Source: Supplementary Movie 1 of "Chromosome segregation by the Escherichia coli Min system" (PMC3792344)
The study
The authors combine computer simulations, biochemistry and live-cell microscopy to ask whether MinD, a membrane-associated ATPase of the Min system, takes part in chromosome segregation in E. coli. They test how MinD and its point mutants interact with DNA, the membrane and the other Min proteins.

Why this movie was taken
It is the wild-type MinD reference for a matching movie with the mutant MinD R219D. Live ΔminB cells (chromosomal MinC, MinD and MinE all deleted) express unlabelled MinD together with MinE-EYFP from one bi-cistronic construct; no MinC is supplied. The single greyscale channel is taken to be EYFP fluorescence, so brightness reports where MinE-EYFP is. DNA and membrane are not labelled. It is one field of many cells, in 9 frames. Scale bar 5 µm. The frame interval, total duration and induction level are not stated in the text available, and no clock is printed.

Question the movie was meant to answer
Where in the cells is MinE-EYFP when it is expressed with wild-type MinD, and does its distribution change over time?

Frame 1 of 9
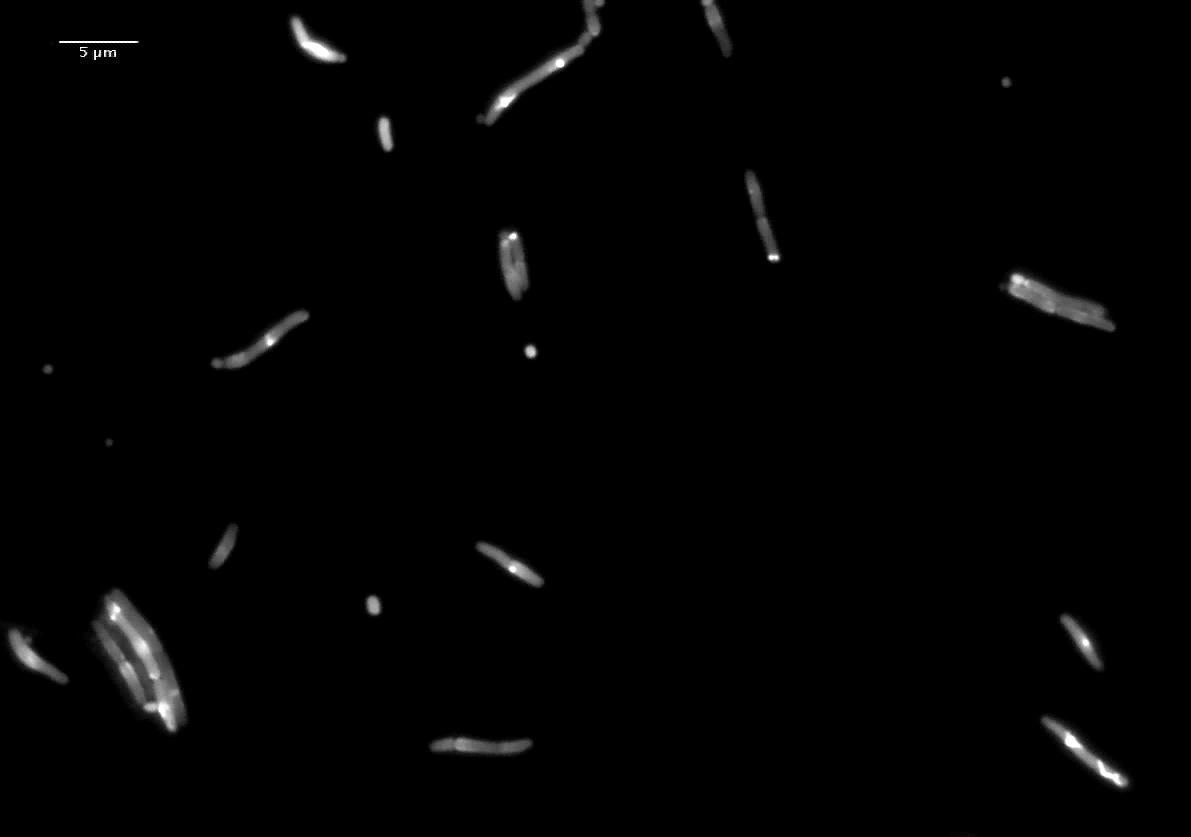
The Min system is a self-organising membrane oscillator. From other work, ATP-bound MinD dimerises and binds the inner membrane through its C-terminal amphipathic helix; MinE then joins it, triggers ATP hydrolysis and releases MinD, which exchanges its nucleotide and rebinds elsewhere, typically toward the opposite pole. MinE follows MinD, often concentrating as a ring at the edge of the MinD zone. MinC normally rides on MinD and blocks FtsZ assembly near the poles. These cells lack MinC, so MinD and MinE could oscillate without restraining polar division. The population fits that: rods and long filaments lie among tiny round bodies, probably minicells, and some filaments carry a small bud at one end.

The experiment asks whether wild-type MinD gives MinE-EYFP a changing distribution, as the reference for R219D. At this moment MinE-EYFP fills most cells diffusely. Three cells hold more of it in one part, with a denser band at that zone's edge: the slender outer cell of the packed group, a long, gently curved cell and the rod cut off by the top edge. Others carry a compact spot near midcell, at one pole of a constricted rod, or in several patches along filaments. Overall brightness differs between cells, probably reflecting uneven expression. The banded zones look like MinE recruited by membrane-bound MinD. The compact spots could be that too, but MinE-EYFP is also prone to aggregate (PMC7276532). One frame cannot separate them; sites that empty and refill would favour oscillation.

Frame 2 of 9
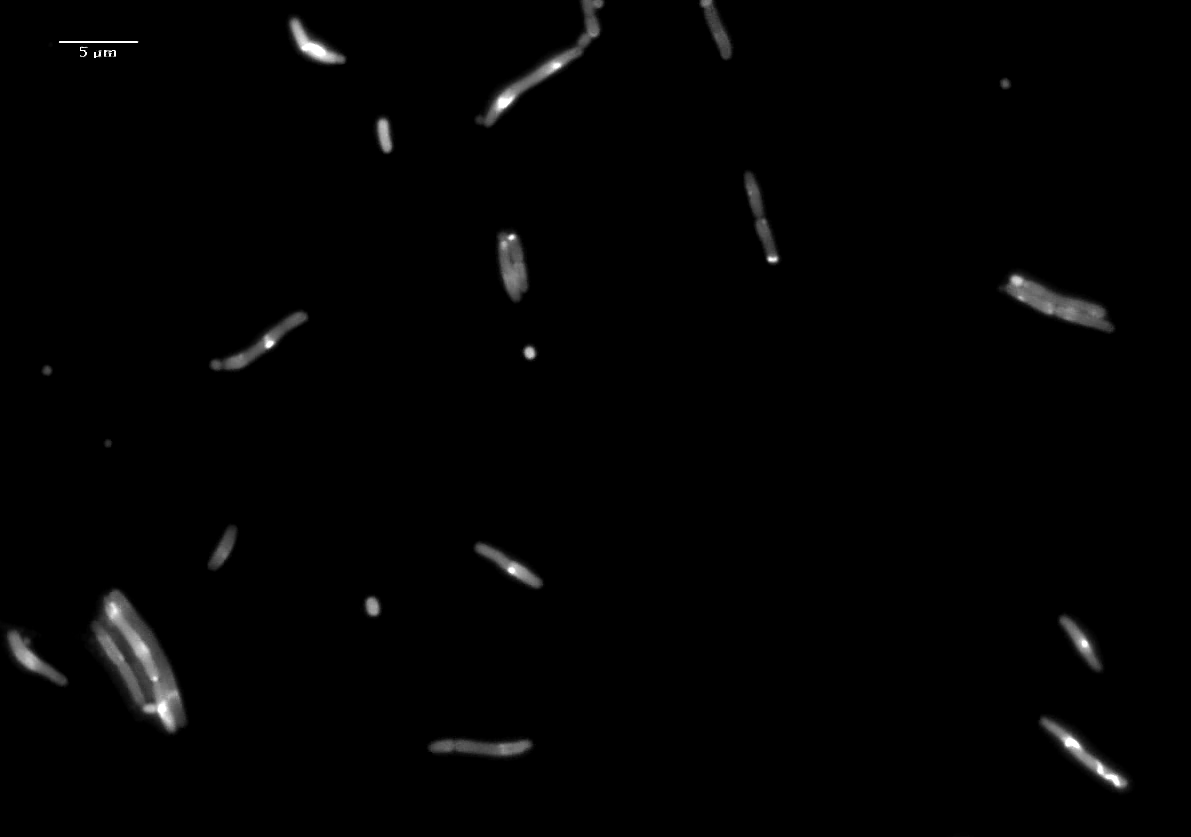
MinE-EYFP is redistributing within single cells while total brightness changes only slightly, as expected if MinD is releasing from one membrane zone and rebinding in another, with MinE following. Three cells switch over this interval. In the slender outer cell of the packed group, the lower half was brighter, with a denser band at the boundary near midcell; now that half has dimmed and the upper half is the brighter one. The band could have been a MinE ring edging a MinD zone, though MinD itself is unseen. The long, gently curved cell loses its band near one end and gains a zone toward the other, and the rod cut off by the top edge moves its brighter zone from the inner part to the half with the free end. The wide rod on the other side of the packed group dims in its middle and brightens toward both ends. Such changes are too fast and local for new synthesis.

The compact midcell spots and the polar cap of the constricted rod hold their positions, and the rod with a midcell spot keeps the same balance between its halves. These probably are a slowly exchanging or aggregated MinE-EYFP pool alongside the mobile one. Two time points show relocation, but not yet a return.

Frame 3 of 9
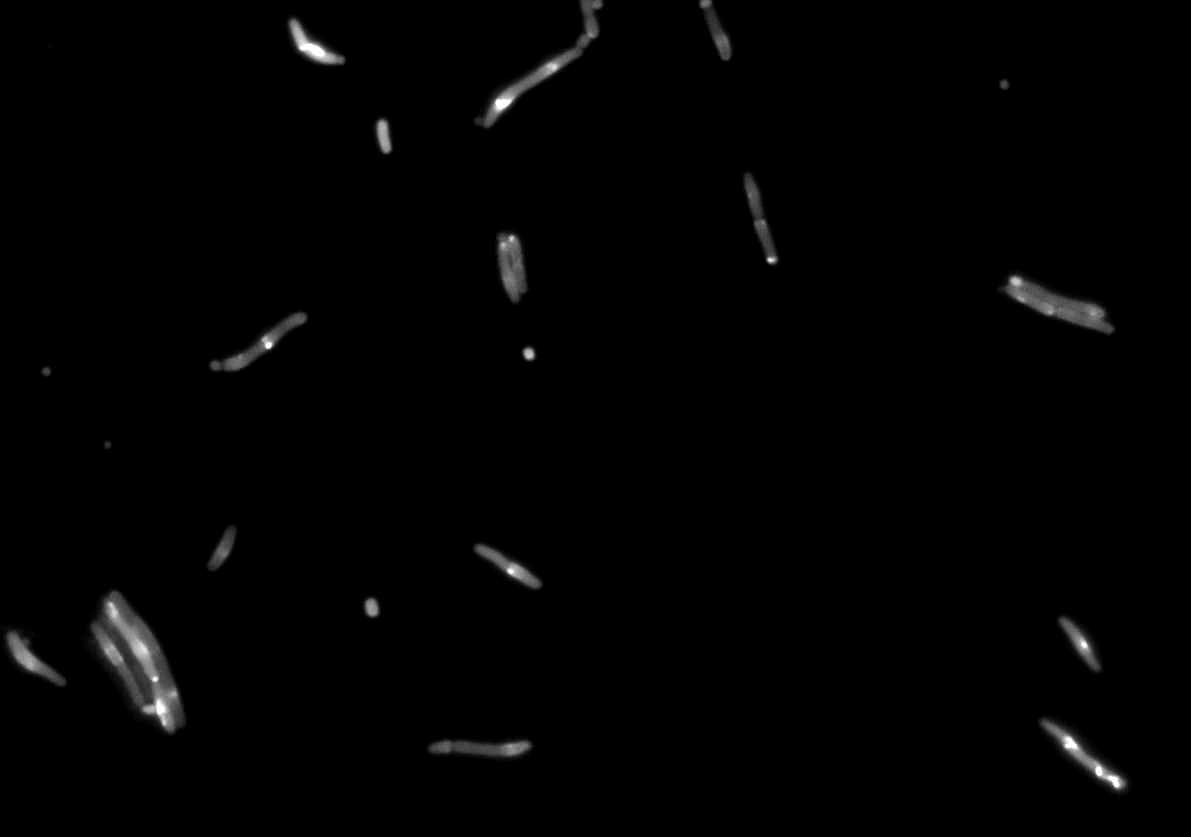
MinE-EYFP now gathers more sharply inside the zones it recently entered, as expected when MinE accumulates on membrane-bound MinD and piles up at the zone's edge. In the slender outer cell of the packed group, the upper half stays brighter, but the signal has condensed into a patch with a dense inner border near midcell, while the lower half is dimmer. This mirrors the first frame's arrangement in the opposite half, so it is probably a MinE ring forming at the edge of a new MinD zone. It has not yet returned to the lower half.

Other cells also redistribute signal: the short dim rod gains a faint midcell band, and the rod cut off by the top edge brightens toward its free end. Their differing patterns suggest each cell runs its own oscillator. The compact midcell spots and polar cap persist, strengthening the case for a slowly exchanging pool, though aggregation remains unproven.

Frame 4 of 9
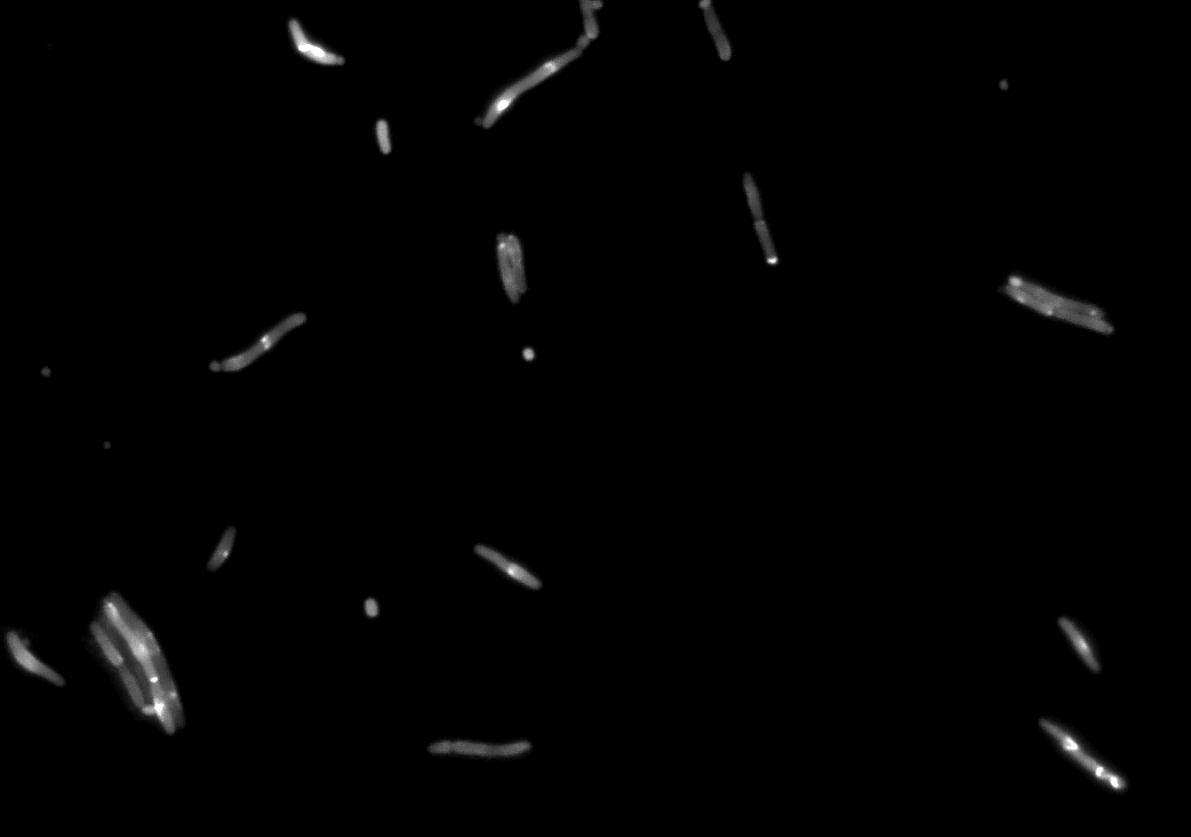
MinE-EYFP is leaving several of the zones it had built up and spreading back through the cells, consistent with MinE stripping MinD from those membrane zones. In the rod at the top edge, the band facing midcell disappears and the remaining signal draws back to the free pole, while the inner half begins to refill. In other work the MinE ring likewise delimits a MinD zone that shrinks from the cell centre toward the pole (PMC7276532). The long, gently curved cell also loses the band of its end zone, with signal left nearest the tip and the opposite part refilling. In the slender outer cell of the packed group, the dense patch has thinned and the lower half has brightened, but the upper half is still the brighter one and keeps its inner border near midcell. These are the early stages of a return, not yet a full reversal.

The wide rod across the packed group does something different: its middle, dim in frame 2, has filled while its ends have dimmed. It probably is long enough to hold a middle zone that alternates with two end zones.

The short dim rod's faint midcell band has condensed into a compact focus. In the filament with a terminal bud, the midcell spot now appears as two foci on opposite sides, as a ring seen side-on would, so some MinE there evidently rearranges. The polar cap of the constricted rod still persists, so a stable pool remains likely there.

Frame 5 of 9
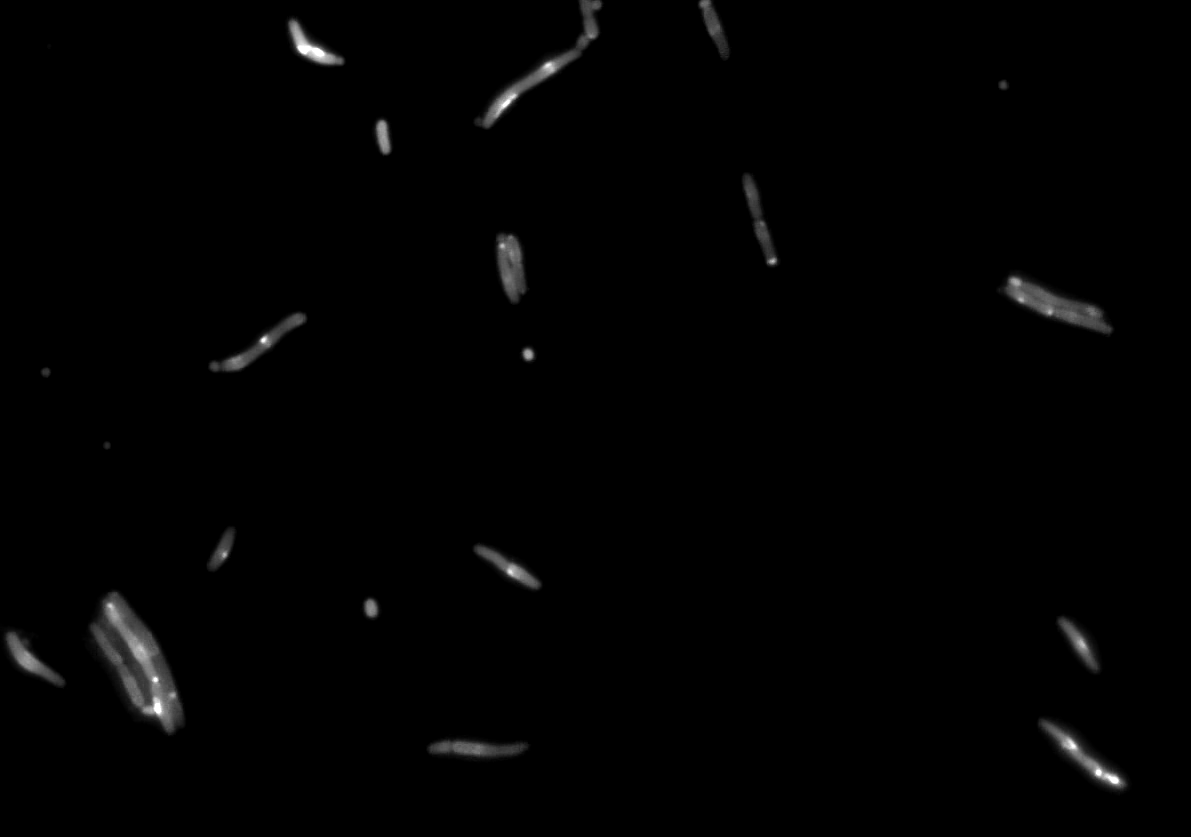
MinE-EYFP completes a return in three cells at once, each going back to the side it occupied in the first frame. In the slender outer cell of the packed group, the upper half has dimmed and the lower half is now the brighter one. The rod at the top edge clears its free end and fills its inner part, and the long, gently curved cell loses signal from its far end and gains it in the opposite part. A zone that empties and then refills is what repeated MinD release and rebinding predicts, and a fixed aggregate would not produce it. The top rod and the curved cell already show a denser edge on the refilled zone, probably MinE gathering at the margin of MinD. The slender cell has not clearly re-formed its border, so MinE is probably still joining the new MinD zone there. In the wide rod of the packed group, the middle zone starts to empty and the ends brighten.

The polar cap of the constricted rod has weakened, with more signal near the constriction in the same half, so my reading of it as a stable pool was too strong; it appears at least partly exchangeable. In the budded filament, one of the paired midcell foci fades. The short dim rod's focus persists, so slower pools or aggregates remain possible.

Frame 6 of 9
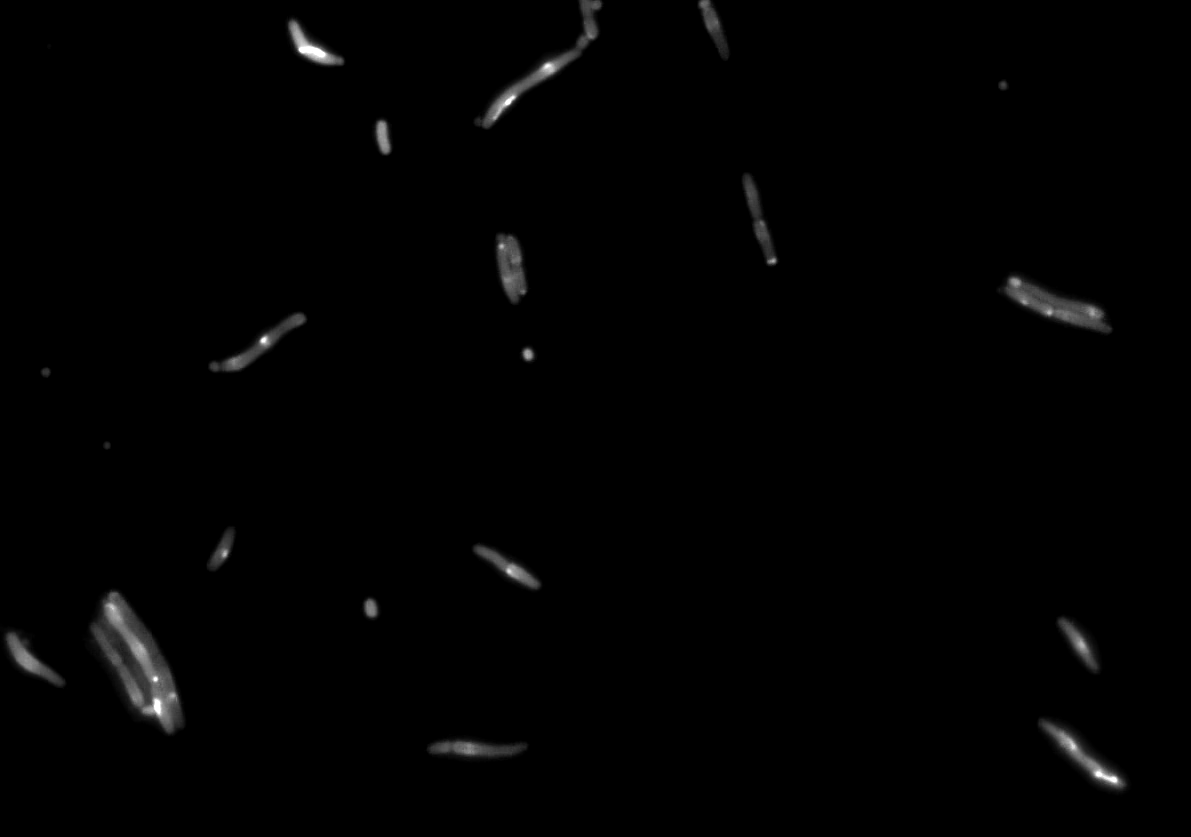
MinE-EYFP is mostly gathering inside zones it had already entered, as expected when MinE keeps joining membrane-bound MinD before stripping it off; few cells switch halves over this interval. In the slender outer cell of the packed group, the lower half stays the brighter one and its signal concentrates toward the lower end, with no clear midcell border. The long, gently curved cell and the rod at the top edge strengthen the zones they refilled last frame. The wide rod of the packed group finishes emptying its middle and is again brightest toward its ends, as in frame 2. Its middle has emptied, filled and emptied, so this cell has completed one cycle.

In the adjacent pair of rods near the field's centre, one rod sharpens the edge of its occupied zone, probably the margin of a MinD zone, and gains a spot at the opposite pole. In the bright filament at lower right, separate foci near one end merge into a more continuous patch, suggesting that these accumulations can exchange or rearrange. By contrast, the main midcell foci of the budded filament and short dim rod barely change, and the constricted rod keeps its polar spot. Slow exchange or aggregation remains possible at these sites.

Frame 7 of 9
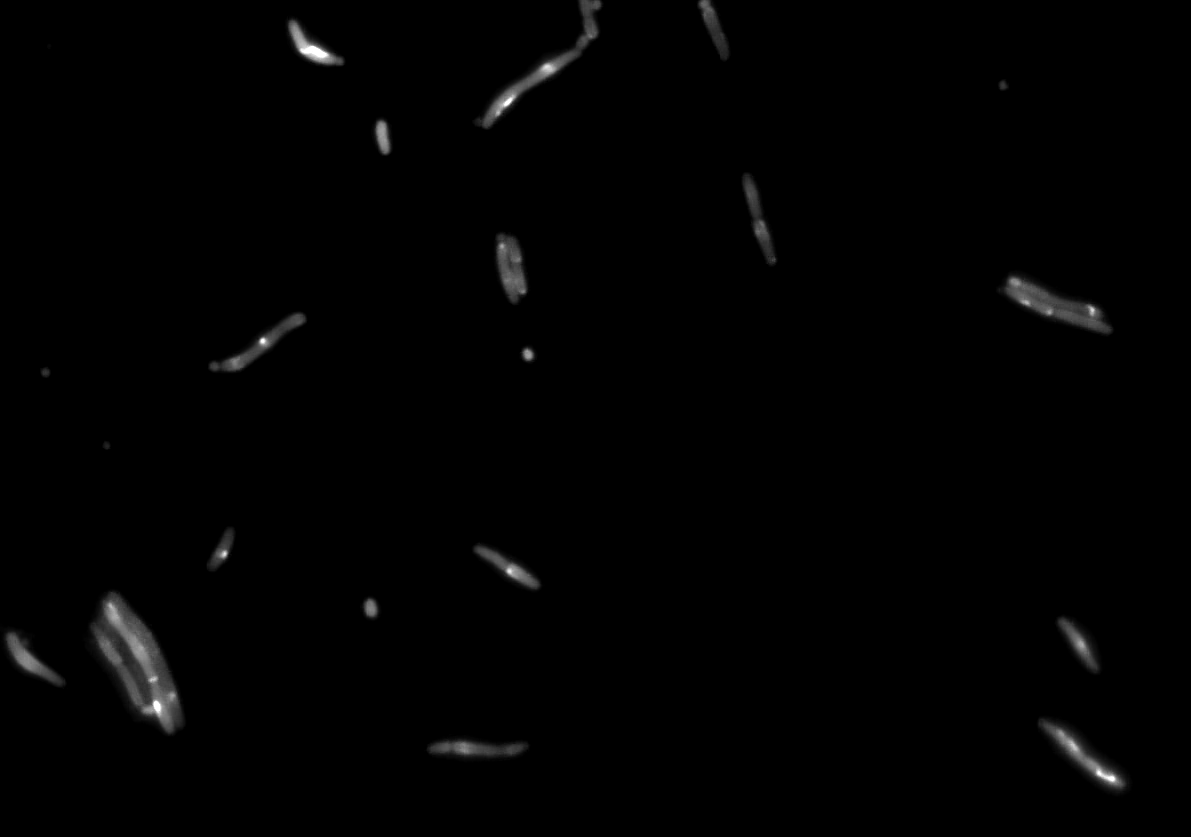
MinE-EYFP is leaving the lower half of the slender outer cell in the packed group and re-entering the upper half, where a broad patch now ends near midcell. The handover is still partial, much as in frame 2: the upper half is only slightly the brighter one and no dense inner border has formed yet. The same half is filling for a second time, with a visit to the other half between, so MinE is cycling there. That is what repeated MinD binding, MinE-stimulated release and rebinding predicts. In the rod at the top edge, the band facing midcell disappears and the signal draws back toward the inner end, the same retreat it made toward the free pole in frame 4. The wide rod's middle begins to refill.

The constricted rod abruptly loses most of its polar spot while MinE-EYFP strengthens beside the constriction in the same half; the other half does not change. This weakens the aggregate reading and suggests that the two halves exchange little, perhaps because division has nearly isolated them, although no return to the pole has been seen. In the packed group's middle cell, a compact focus becomes a short transverse band, possibly a ring seen side-on. The midcell foci of the budded filament and short dim rod persist, so a slower pool or aggregate remains possible there.

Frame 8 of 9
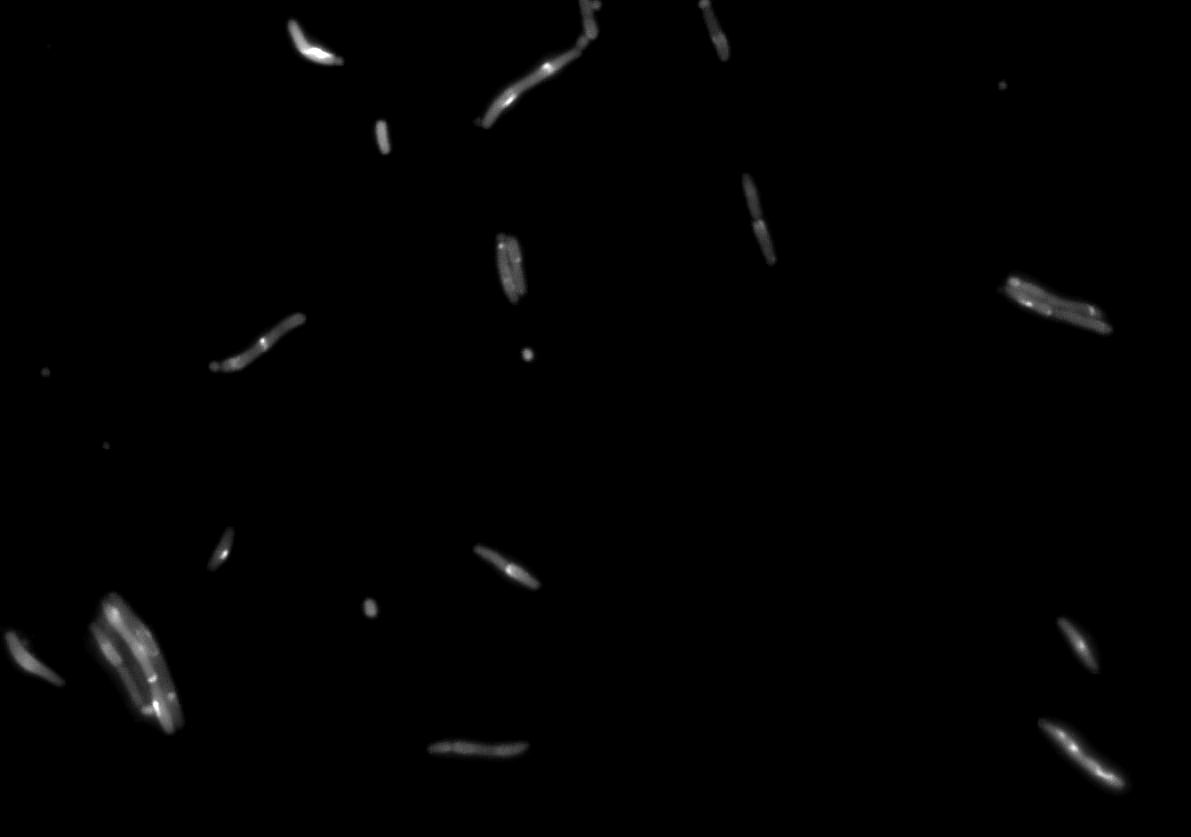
MinE-EYFP is in different phases of the cycle in different cells, which fits separate oscillators rather than a field-wide change. In the slender outer cell of the packed group, MinE-EYFP keeps accumulating in the upper half it re-entered last frame: the patch is denser and ends sharply near midcell, so MinE is probably still loading onto membrane-bound MinD before stripping it off. The rod at the top edge brightens again toward its free end, with a dense inner edge; it filled that end in frames 2 to 4 and had cleared it by frame 5, so it has now gone through a full cycle. The long, gently curved cell is only part-way across: it loses its off-centre patch and gains signal toward the opposite end, leaving the two sides nearly equal. The wide rod's middle zone is full for the second time.

In the budded filament, the midcell focus again becomes a short transverse band with signal on both sides, as in frame 4. A wholly inert aggregate there is now less likely, so my frame 7 emphasis on persistence was too strong; a slow, MinD-dependent ring is possible. The short dim rod's focus still holds its place.

